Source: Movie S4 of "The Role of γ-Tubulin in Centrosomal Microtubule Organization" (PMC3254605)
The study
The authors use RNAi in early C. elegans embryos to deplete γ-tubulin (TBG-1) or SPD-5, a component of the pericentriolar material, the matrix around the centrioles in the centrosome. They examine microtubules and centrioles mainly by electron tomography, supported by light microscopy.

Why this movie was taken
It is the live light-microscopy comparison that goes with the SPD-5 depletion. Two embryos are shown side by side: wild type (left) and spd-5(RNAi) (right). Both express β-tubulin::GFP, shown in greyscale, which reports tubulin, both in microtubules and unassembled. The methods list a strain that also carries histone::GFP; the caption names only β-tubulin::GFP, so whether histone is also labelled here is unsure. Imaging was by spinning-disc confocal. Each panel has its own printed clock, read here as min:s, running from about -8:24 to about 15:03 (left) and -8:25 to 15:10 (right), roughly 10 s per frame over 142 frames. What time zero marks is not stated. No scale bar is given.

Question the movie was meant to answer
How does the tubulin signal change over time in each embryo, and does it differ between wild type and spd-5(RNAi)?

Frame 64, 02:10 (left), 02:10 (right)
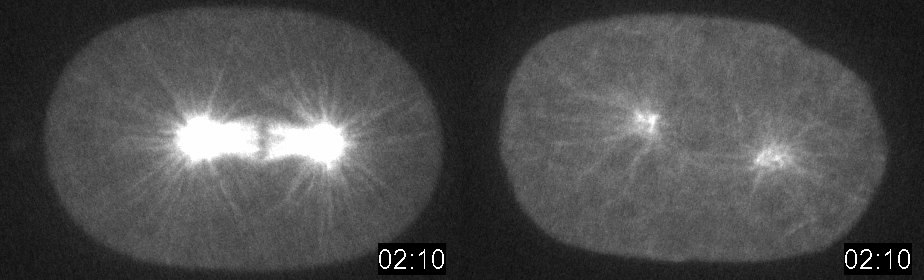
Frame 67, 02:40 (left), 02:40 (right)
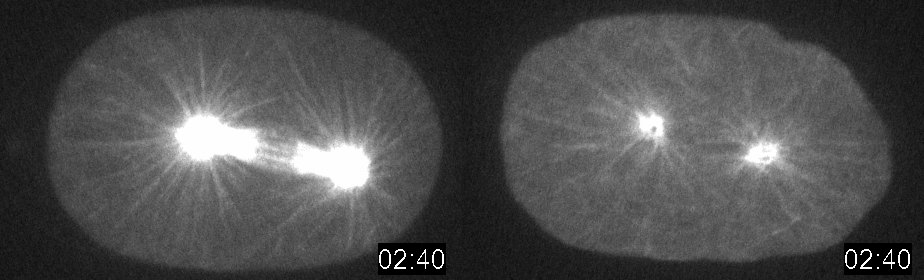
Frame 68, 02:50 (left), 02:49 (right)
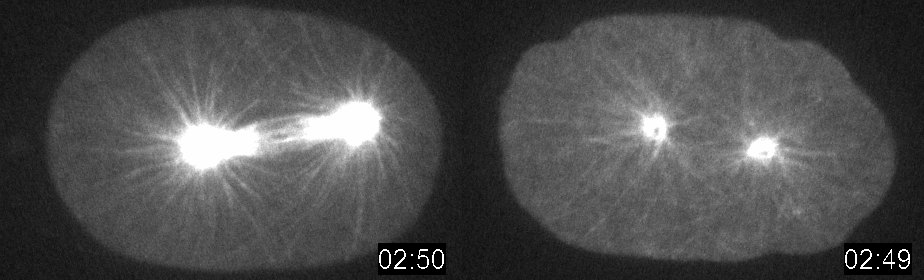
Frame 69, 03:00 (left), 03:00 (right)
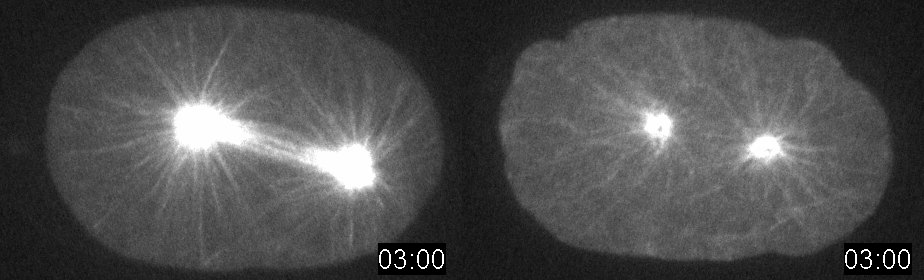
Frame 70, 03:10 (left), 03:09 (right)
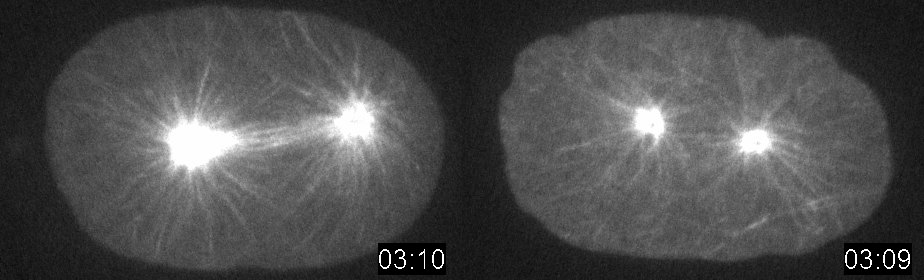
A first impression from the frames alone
Chromatin masses that never met as pronuclei converge during mitosis and end as abutting nuclei. Seen: before mitosis the pronuclei stall apart. After microtubule clusters form, the masses approach from about 02:00, faint filaments lie between them at 03:20-03:59, and the nuclei abut by 08:39. Most closure coincides with radial arrays around both clusters. Inference: overlapping microtubules with a minus-end motor could pull them together, so chromatin arrays may partly substitute for asters in bringing genomes together. Cytoplasmic flow and cortical contraction are real alternatives, since both clusters also shift together at 03:09.

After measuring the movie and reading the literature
Separated parental chromosome masses draw together during mitosis
In the one worm embryo filmed without a key centrosome protein, egg and sperm nuclei that never met move from about 19 to about 8 micrometres apart during mitosis, while microtubule arrays surround their presumed chromosomes, and then swell until they touch; what moves them is untested.

What moves the masses is untested: it needs filament cutting or timed microtubule loss, and tracking in volume. The count is one embryo of one, and no other movie in the paper can repeat it.

In a normal worm zygote the sperm's centrosome brings the egg and sperm pronuclei together before mitosis. In this spd-5(RNAi) embryo they never meet. The first reader noticed that the two masses still approach during mitosis and end as touching nuclei. The pixels support that, with corrections.

The pronuclei do not just stall. They come within about 14 µm, then drift apart to about 19 µm by frames 54-56, before arrays are visible. As radial microtubule arrays form at frames 58-61 the trend reverses, and the masses close until about frame 86. Some fast early closure is tubulin signal condensing to one side of each nuclear cloud. Late on, tubulin caps on the outer sides of the nuclei make bright spots overstate the gap. By eye the nuclear outlines are already about 8 µm apart at frames 86-88; swelling then brings them into contact.

Is it flow? Partly. Back-and-forth steps shared by both masses also appear in the cytoplasm between them (r=0.68, against 0.26 in a still-cytoplasm simulation), and late texture around the posterior mass moves with it. But net closure was 63 px for the masses, against 18 px (95% 0 to 36) in surrounding cytoplasm and 4 px (-30 to 38) behind them; an injected drift was largely recovered. Flow alone in this plane seems insufficient.

Is it the arrays? Timing of the reversal says perhaps. Two measurements speak against a simple link: approach is fastest while arrays are weak, and stops while tubulin around the masses is still high. A near-ring texture test failed its control and was dropped.

The first reader's overlap-and-motor mechanism is not tested. Filaments between the masses are visible at frames 71-75, after approach began. Since both masses move toward each other and toward the embryo centre, mutual pulling and independent centring, known for centrosomes, cannot be separated. Bare aster pairs in this zygote space apart instead.

The source paper uses the movie for weak microtubule outgrowth and does not mention the approach. The nearest paper opened, PMC9799973, cites absent pronuclear migration after spd-5(RNAi). What is left as possibly new is the later approach. Hamill 2002 could not be read and may show it.

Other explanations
(a) Flow or cortical contraction carries the masses: 35% as the main cause. For: common-mode motion, co-motion around B at frames 77-86, early ingressions and a late furrow, frames 64-101, fast early closure with weak arrays. Against: far and rear texture closes less than the masses; both intervals lie below 63 px. One plane cannot exclude flow near the masses or out of plane. 
(b) Within the array account: independent centring versus mutual pulling with a minus-end motor cannot be separated, because motion toward partner and toward embryo centre nearly coincide. I favour centring slightly: approach began before visible bridging at frames 71-75. Polarity, overlap and motor are untested. 
(c) Measurement effects as the whole account: 15%; as a part, certain (signal condensation at frames 58-63, outer-cap bias from about 84, focus). They cannot easily explain the change from 14-19 µm between dark pronuclei to about 8 µm between dark re-formed nuclei, unless out-of-plane motion is large.

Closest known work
Nearest opened: PMC9799973: spd-5(RNAi) zygotes with mCherry::tubulin from nuclear envelope breakdown; cites Hamill 2002 for lack of pronuclear migration and spindle failure; 'compromised asters' in Fig 2C (images not viewable). Same depletion and stage. Left as new: later approach of the masses and contact by swelling, which the passages read do not mention. 
PMC7544505 (opened): paired nuclei after lamina persistence; same end picture, but those pronuclei met. 
PMC5552355 (opened): dynein-driven organelle transport centres centrosomes; here centrosomes are compromised. 
PMC10627822 (opened): non-nuclear aster pairs space APART by dynein; opposite direction. 
PMC6417861 (opened) and PMC5838244 (opened, a check, no matching passage): not on this approach. 
Not readable: Hamill 2002, the likeliest place for the same result; PMC2173857 and PMC37338 not in the collection.

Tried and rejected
Near-ring texture test (24-45 px): r=0.88, but a still-cytoplasm simulation gave nearly the same; discarded. Peak tracking and single-pair flow maps too noisy; ensemble flow recovered an injected drift (-1.56 for -1.5 px/frame) with wide spread. Ring fit failed at frames 82-86. Bright centroid rejected for late distance. 'Stops as arrays fade' dropped: tubulin near the masses was still 16-18 at frames 86-88. Dose link between array strength and speed: not found. Stage drift rejected. Ten searches found no report; few 2001-2004 papers are indexed.

